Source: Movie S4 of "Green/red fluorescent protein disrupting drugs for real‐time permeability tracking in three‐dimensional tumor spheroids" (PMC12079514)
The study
The authors grow three-dimensional spheroids from cancer cell lines that express fluorescent proteins, add small-molecule drugs, and use live automated microscopy to study how drugs behave in tumor-like tissue.

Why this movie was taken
It belongs to a comparison of three covalent EGFR inhibitors (afatinib, osimertinib, neratinib) in mature spheroids. According to its caption, this one shows afatinib; the frames carry no drug label, and similar movies exist for the other two drugs. The spheroid is made of Cal33 cells (human head and neck squamous cell carcinoma) expressing eGFP; in these experiments spheroids were 96 h old and the drug was given at 0.03 mg/mL. Single panel: green is the cells' GFP, overlaid on brightfield (grey). LionHeart widefield microscope; the printed clock runs from 0:00:00 to 5:00:00 (h:min:s) over 21 frames, so about 15 min apart if evenly spaced. The scale bar appears to read 1000 µm. No untreated control is shown in this movie.

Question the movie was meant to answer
Does the green signal of the spheroid change over 5 h with the drug, and if so, when and where?

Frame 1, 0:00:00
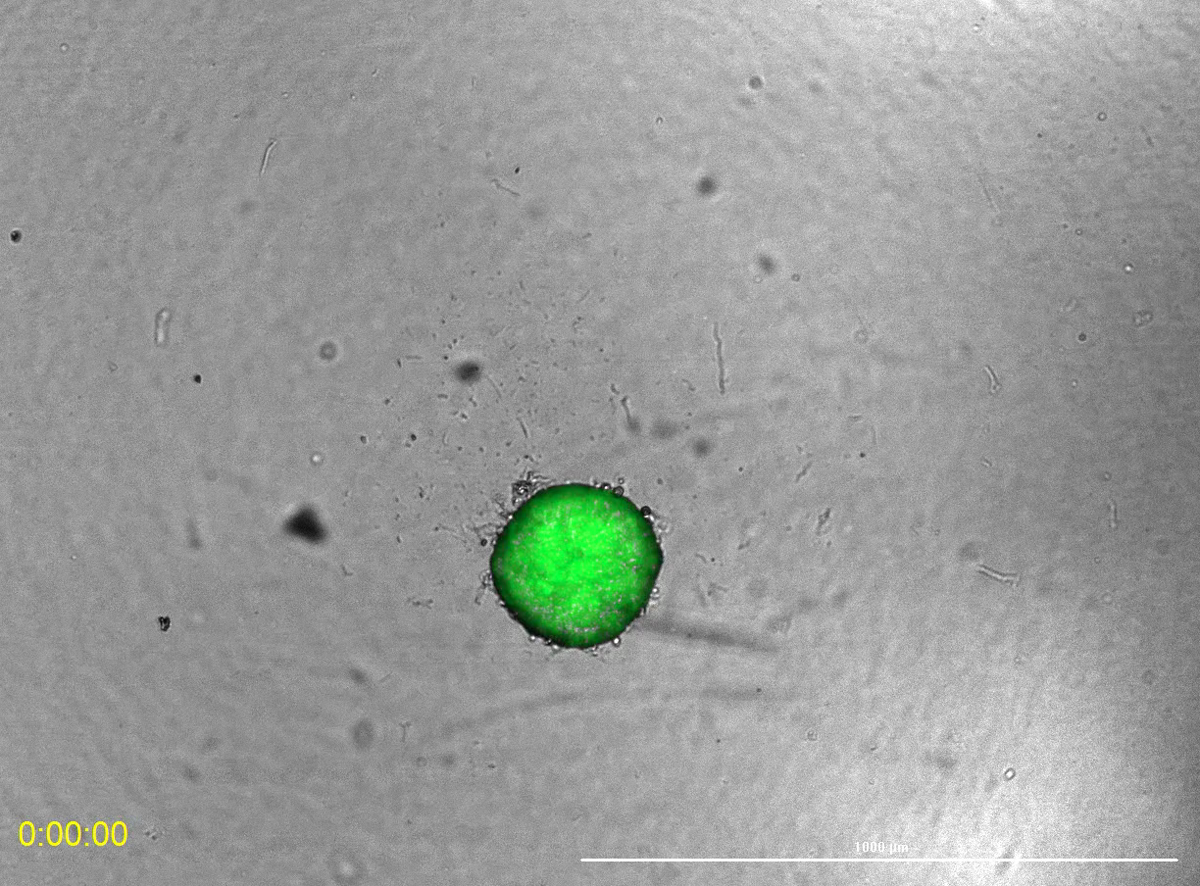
The Cal33 carcinoma cells have packed into a single compact spheroid, about 280 µm across by the scale bar. Cells in such aggregates are typically held together by E-cadherin junctions and matrix, and the tight packing forces a drug to enter from the surface, cell layer by cell layer. Free eGFP normally fills the cytosol and stays there while the plasma membrane is intact, so its signal reports living, sealed cells. It could also drop through acidification, proteolysis or reduced synthesis.

Afatinib covalently binds a cysteine in the EGFR kinase pocket and blocks growth and survival signalling. The stated dose, however, is roughly 60 µM, far above the nanomolar range that inhibits EGFR, so rapid off-target toxicity is possible. The experiment asks whether cells lose GFP, how soon, and whether the loss begins at the exposed rim.

At the clock's zero the spheroid looks intact: GFP is strong throughout and the border is smooth and sharply bounded. The brighter centre, partly saturated here, probably reflects the thicker column of cells that widefield imaging sums there, rather than higher expression in the core. Small rounded bodies and ragged material without evident GFP cling to the rim, probably dead or shed cells from the culture period.

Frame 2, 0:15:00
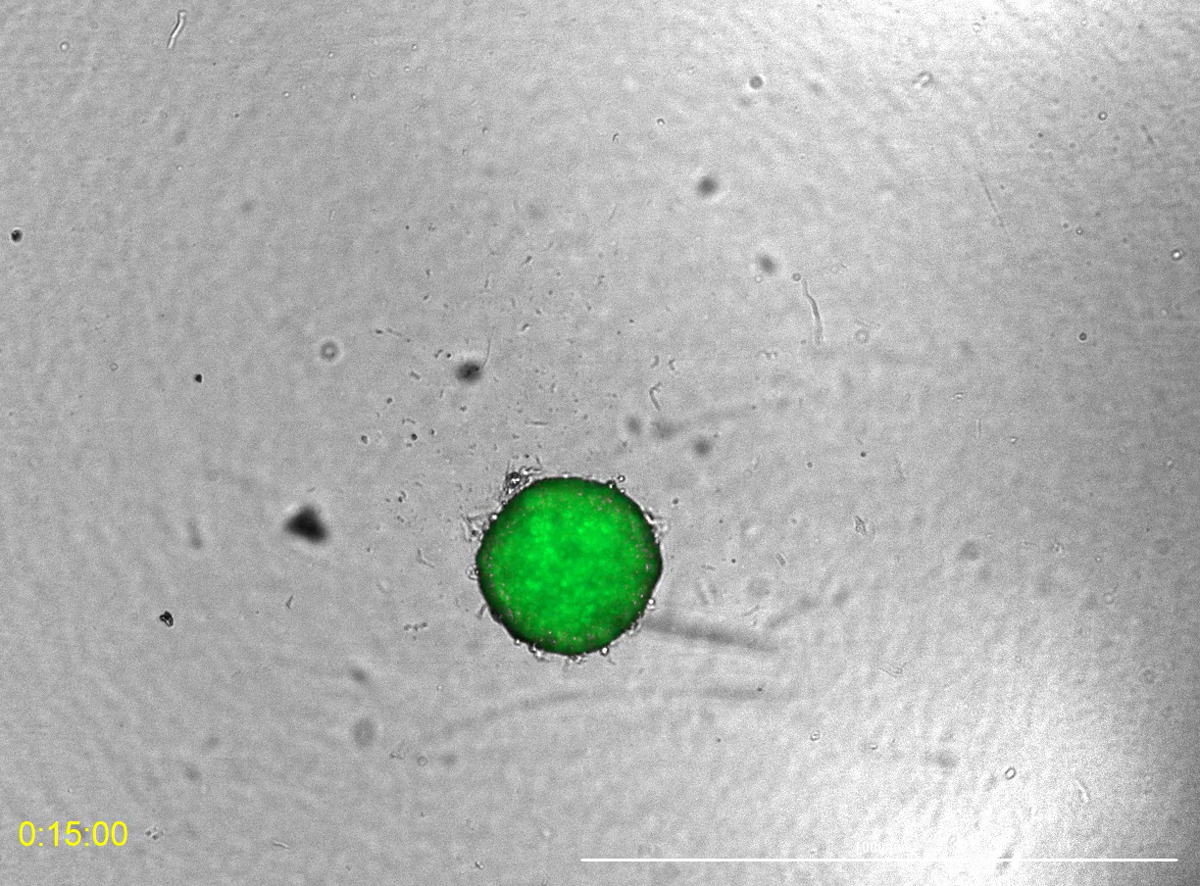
Within 15 minutes the spheroid has swollen, and its cells have spread the same GFP over a larger area. Its diameter rises from about 280 to 304 µm, which would mean roughly a quarter more volume if it expands equally in depth. That is far too fast for proliferation. Cells are probably taking up water, or junctions and cortical tension are relaxing so that the aggregate loosens or flattens. Marks on the well floor keep their positions and similar sharpness, so a change of scale or a large focus shift is unlikely. Spheroids given neratinib or osimertinib in the same series swell by a similar 7 to 10% in diameter over their first 15 minutes, so the cause is probably medium addition, handling or warming rather than anything special to afatinib.

The bright interior dims most, but the GFP summed over the whole spheroid in the GFP-only recording (Movie S3) stays about the same, so early leakage need not be invoked. GFP still fills the spheroid, the border stays smooth, and no rim-first front is evident: the cells remain sealed at this stage.

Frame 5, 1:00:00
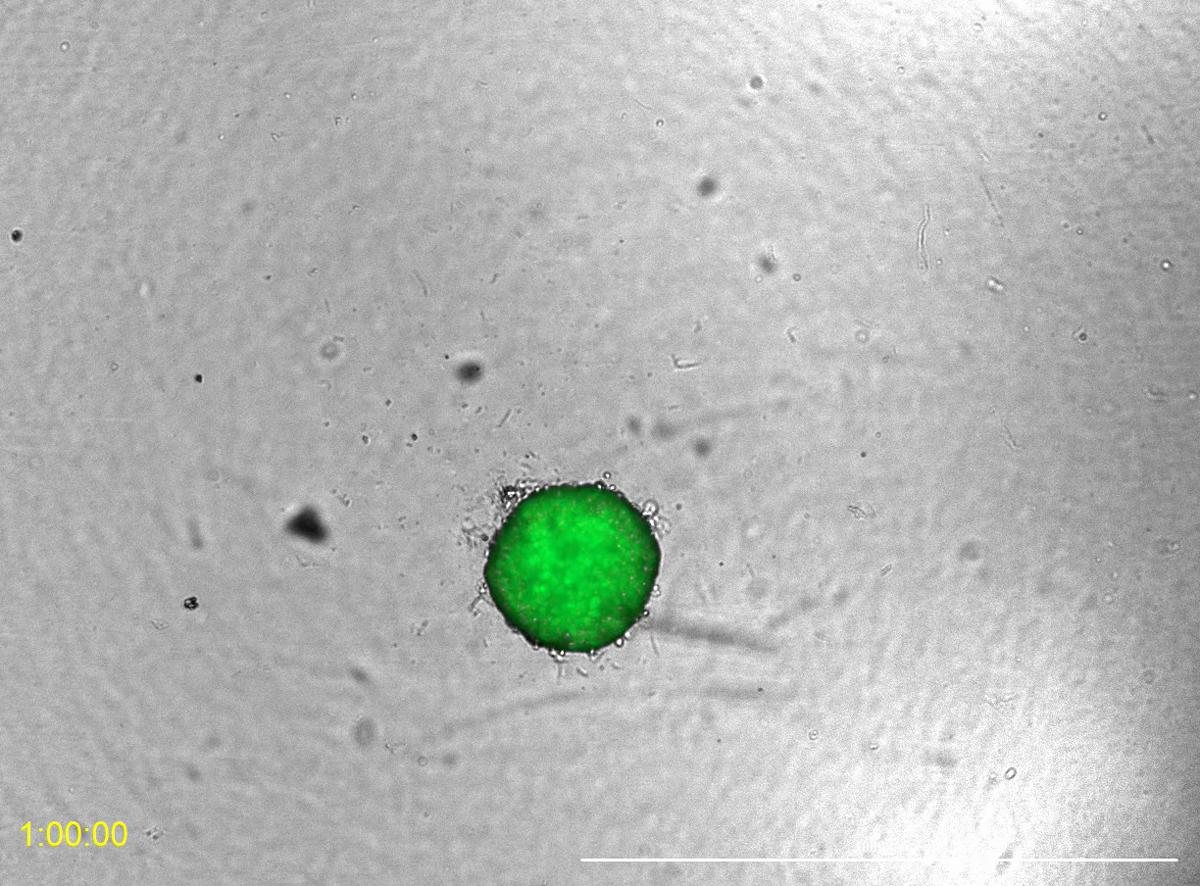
The spheroid is now contracting: its diameter falls from about 304 to 289 µm, roughly three-quarters of it in the first 15 minutes, and ends slightly above its starting size. Compaction would explain this if cells restore their volume by exporting ions and water, or if actomyosin and cell-cell junctions tighten again. Cell shrinkage under drug stress is another possibility. Recovery this quick argues that the cells still control their volume, and that the first expansion was a brief response to drug or medium addition.

Most cells still retain GFP: the total slips by only about 7%, and the centre brightens slightly as the tissue packs together. No inward-moving front of GFP loss is visible, so widespread membrane rupture has not begun. At the surface, a cluster of rounded bodies without evident GFP has become more prominent on one flank, probably blebs or loosened, dying cells, though earlier debris gathering there could look the same.

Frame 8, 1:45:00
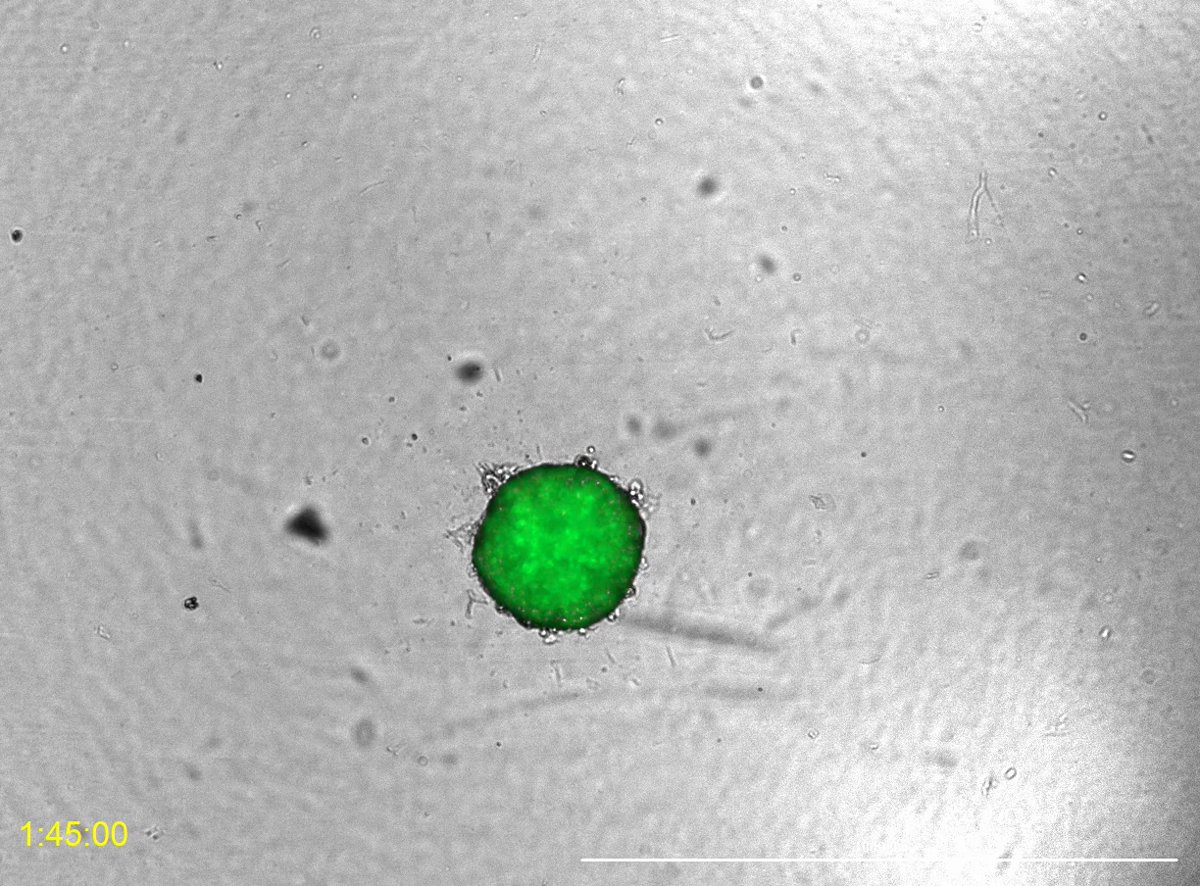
The spheroid's cells still retain most of their GFP, but the signal has become slightly dimmer and patchier between 1:00 and 1:45, with brighter cells or small groups standing out from darker neighbours. Uneven early leakage, acidification or stress could produce this. The change is modest, about 5%, and is similar from rim to centre, so the tissue has not undergone widespread membrane rupture.

Contraction has nearly stopped: the diameter stays close to 287 µm, supporting a transient swelling followed by recovery. The whole spheroid also moves roughly 40 µm, mostly in the first half hour, while marks on the well floor stay put. Because it carries its attached debris along, this is probably passive drift of a weakly attached aggregate rather than cell migration; slight tilting could contribute to the altered GFP pattern. Rounded bodies and ragged tufts lacking evident GFP stand out more at the surface, consistent with gathered debris or limited shedding of dying cells.

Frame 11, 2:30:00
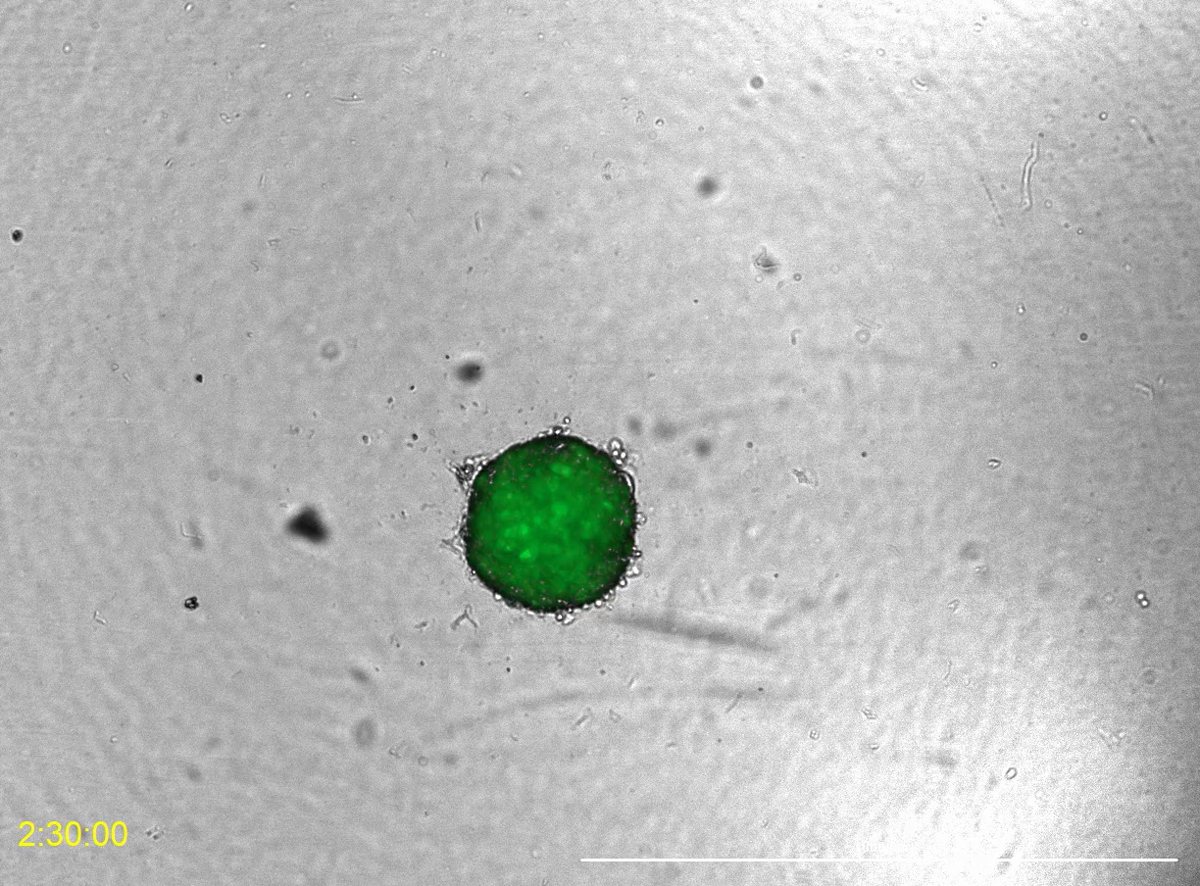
The carcinoma cells are now losing GFP steadily, and the whole spheroid is taking part. About 30% of the signal goes between 1:45 and 2:30, while scattered cells still stand out brightly. The overlay shows a dark, grainy border, but there the brightfield grain covers weak GFP and exaggerates the effect. In the GFP-only recording of the same spheroid (Movie S3) the outer cells lose about 38% and the centre about 31%, a slight lead for the exposed surface rather than a front. This fits drug that has already reached many depths, with leakage through damaged membranes or acidification quenching GFP. Neighbouring cells probably differ in drug uptake or tolerance.

From 2:15 that recording also shows a faint GFP haze spreading into the medium while the spheroid itself dims, which favours leakage, though it is close to the detection limit.

The spheroid swells again as the GFP falls. Its diameter grows from about 287 to 299 µm, in length and width alike, or about 13% in volume if depth follows. In ferroptosis, for example, cells swell before their membranes rupture [PMC10987646], so failing volume control is a plausible cause here. A drift of about 30 µm between 2:00 and 2:15 could add some rolling. Rounded bodies without evident GFP line much of the rim, suggesting blebbing or loosening of surface cells.

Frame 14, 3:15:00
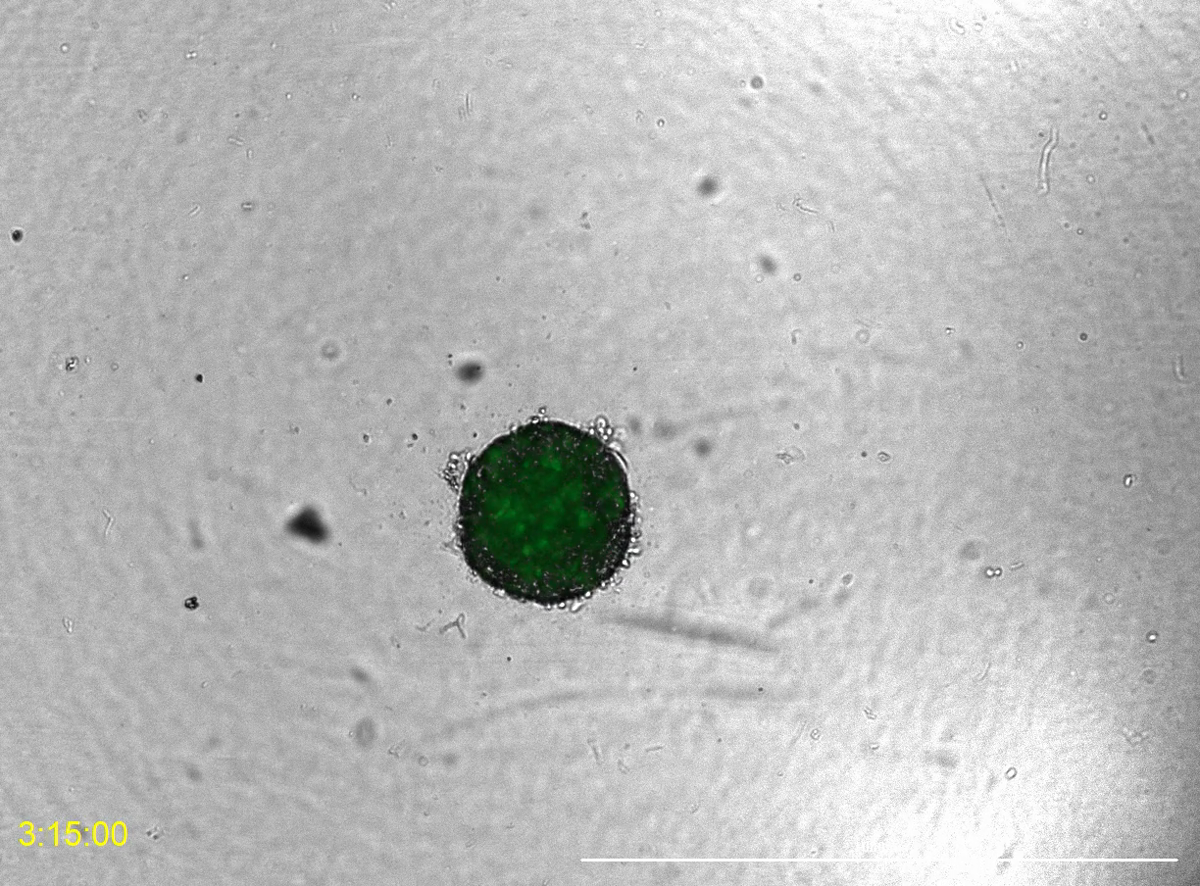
The carcinoma cells are now losing GFP at their fastest, at every depth together. Between 2:30 and 3:15 the spheroid loses more than half of what remained, reaching about 29% of its 0:15 signal. GFP lasts about 26 h in cells [PMC6359690], so blocked EGFR signalling or halted synthesis cannot explain so fast a drop. Leakage through permeabilised membranes is the likeliest cause, and is the main route of GFP loss at the end point of cell death in another carcinoma line [PMC6100089]; the faint GFP haze around the spheroid in the GFP-only recording persists to 3:15 and supports it. Acid quenching is possible. Steady bleaching fits poorly with the stable GFP of the first hour.

The dark outer zone of the overlay broadens, but mostly because brightfield grain now outshines the dim GFP there. In the GFP-only recording the rim and centre both keep about 30% of their early signal, and bright cells persist even within 20 µm of the edge. Individual tolerance therefore explains the survivors better than shelter in the core, although widefield blurs depth. Granules and small bodies become conspicuous across the surface, consistent with blebbing cells, though fading GFP also unmasks them.

The aggregate holds together and swells only slightly further, from about 299 to 304 µm, so cells are losing GFP without the spheroid breaking apart.

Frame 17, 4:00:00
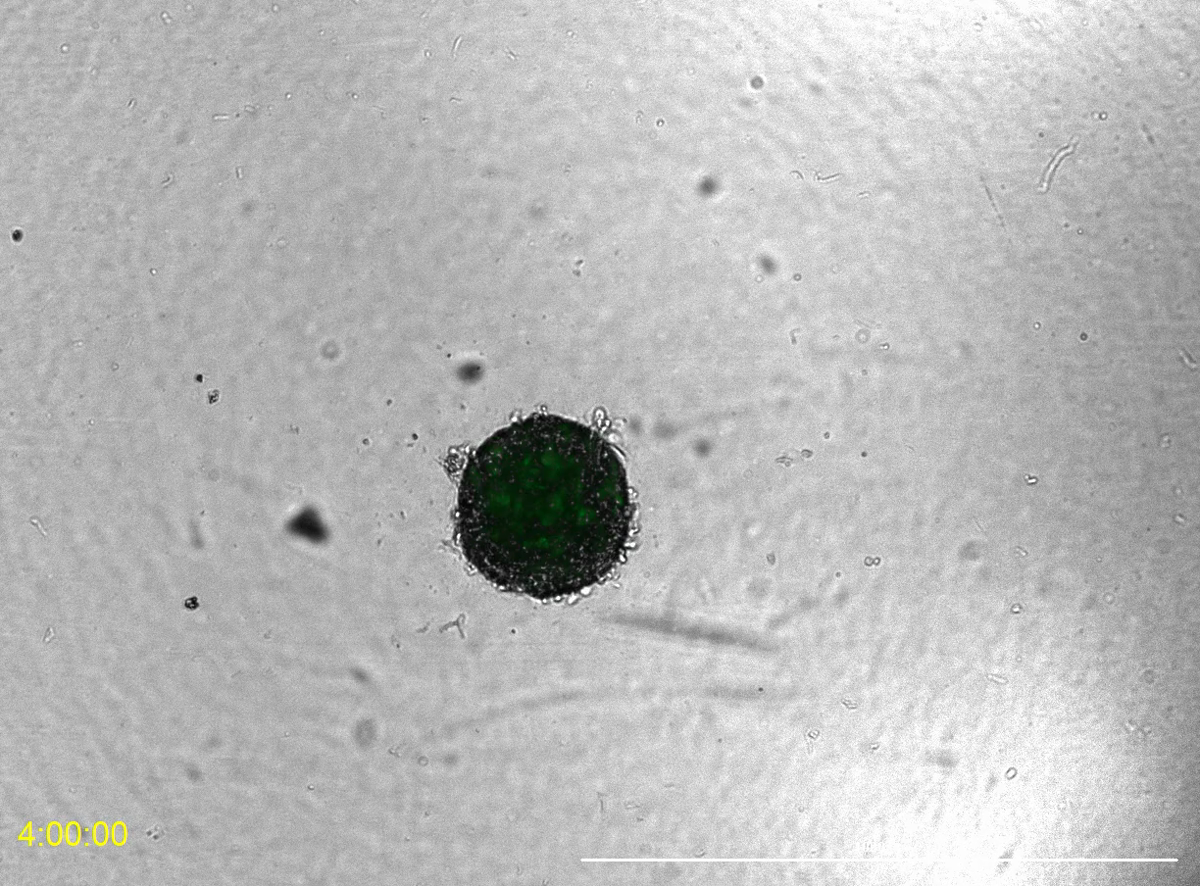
The carcinoma cells that still hold GFP are now a scattered minority, and they lie at all depths. GFP falls at each step from 3:15 to 4:00, from about 29% to 16% of the 0:15 signal, and in the GFP-only recording (Movie S3) the rim and the centre lose nearly the same share. The inward spread of the dark, grainy zone is mostly brightfield grain covering GFP that has become too faint to show in the overlay. One flank has lost a little more than the rest, and a few brighter cells or small groups remain, some within 20 µm of the edge. These survivors are probably more tolerant cells rather than sheltered ones.

A toxic threshold reached at different times in different cells would fit. Afatinib is a weak base, and the EGFR inhibitors gefitinib and osimertinib disturb lysosomal acidity, gefitinib probably by accumulating there [PMC6799834], so differences in lysosomal uptake could set the timing; this movie cannot show that. The faint haze around the spheroid fades after 3:15, as expected if leakage slows and released protein dilutes in the medium.

The spheroid stays near 303 µm across and its rim bodies remain attached, so cell-cell adhesion or matrix still holds the failing tissue together without obvious fragmentation.

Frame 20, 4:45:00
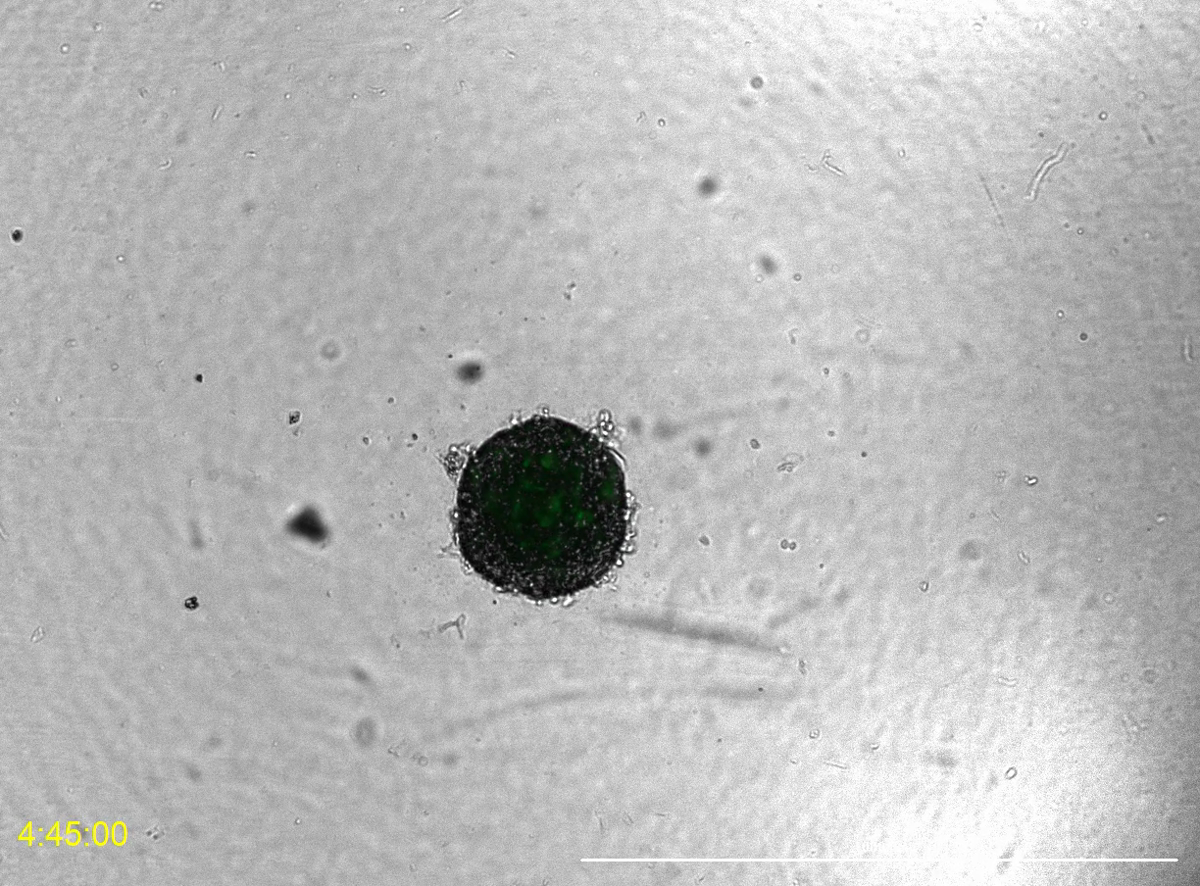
The last GFP-retaining carcinoma cells now part ways: some keep fading while others hold steady. The spheroid's GFP declines slowly from 4:00 to 4:45, from about 16% to 11% of the 0:15 signal, and rim and centre decline about equally in the GFP-only recording (Movie S3). Cells on one flank that were clear at 4:00 lose a third or more of their signal, while a few cells or small groups in the centre and toward the opposite flank keep theirs, and their positions. Two of these holdouts lie only about 10 to 30 µm from the rim. Even at the spheroid's mid-height they would be just one to a few cell layers deep, so shelter from the drug does not easily explain their survival. Probably their membranes resist longer, or they accumulate less drug, or they started with more GFP. Individual tolerance seems to matter more than depth in deciding when a cell fails.

The spheroid stays about 300 µm across and keeps its attached rim bodies. Dying cells can remain bound by junctions and matrix, so the intact outline says little about viability.

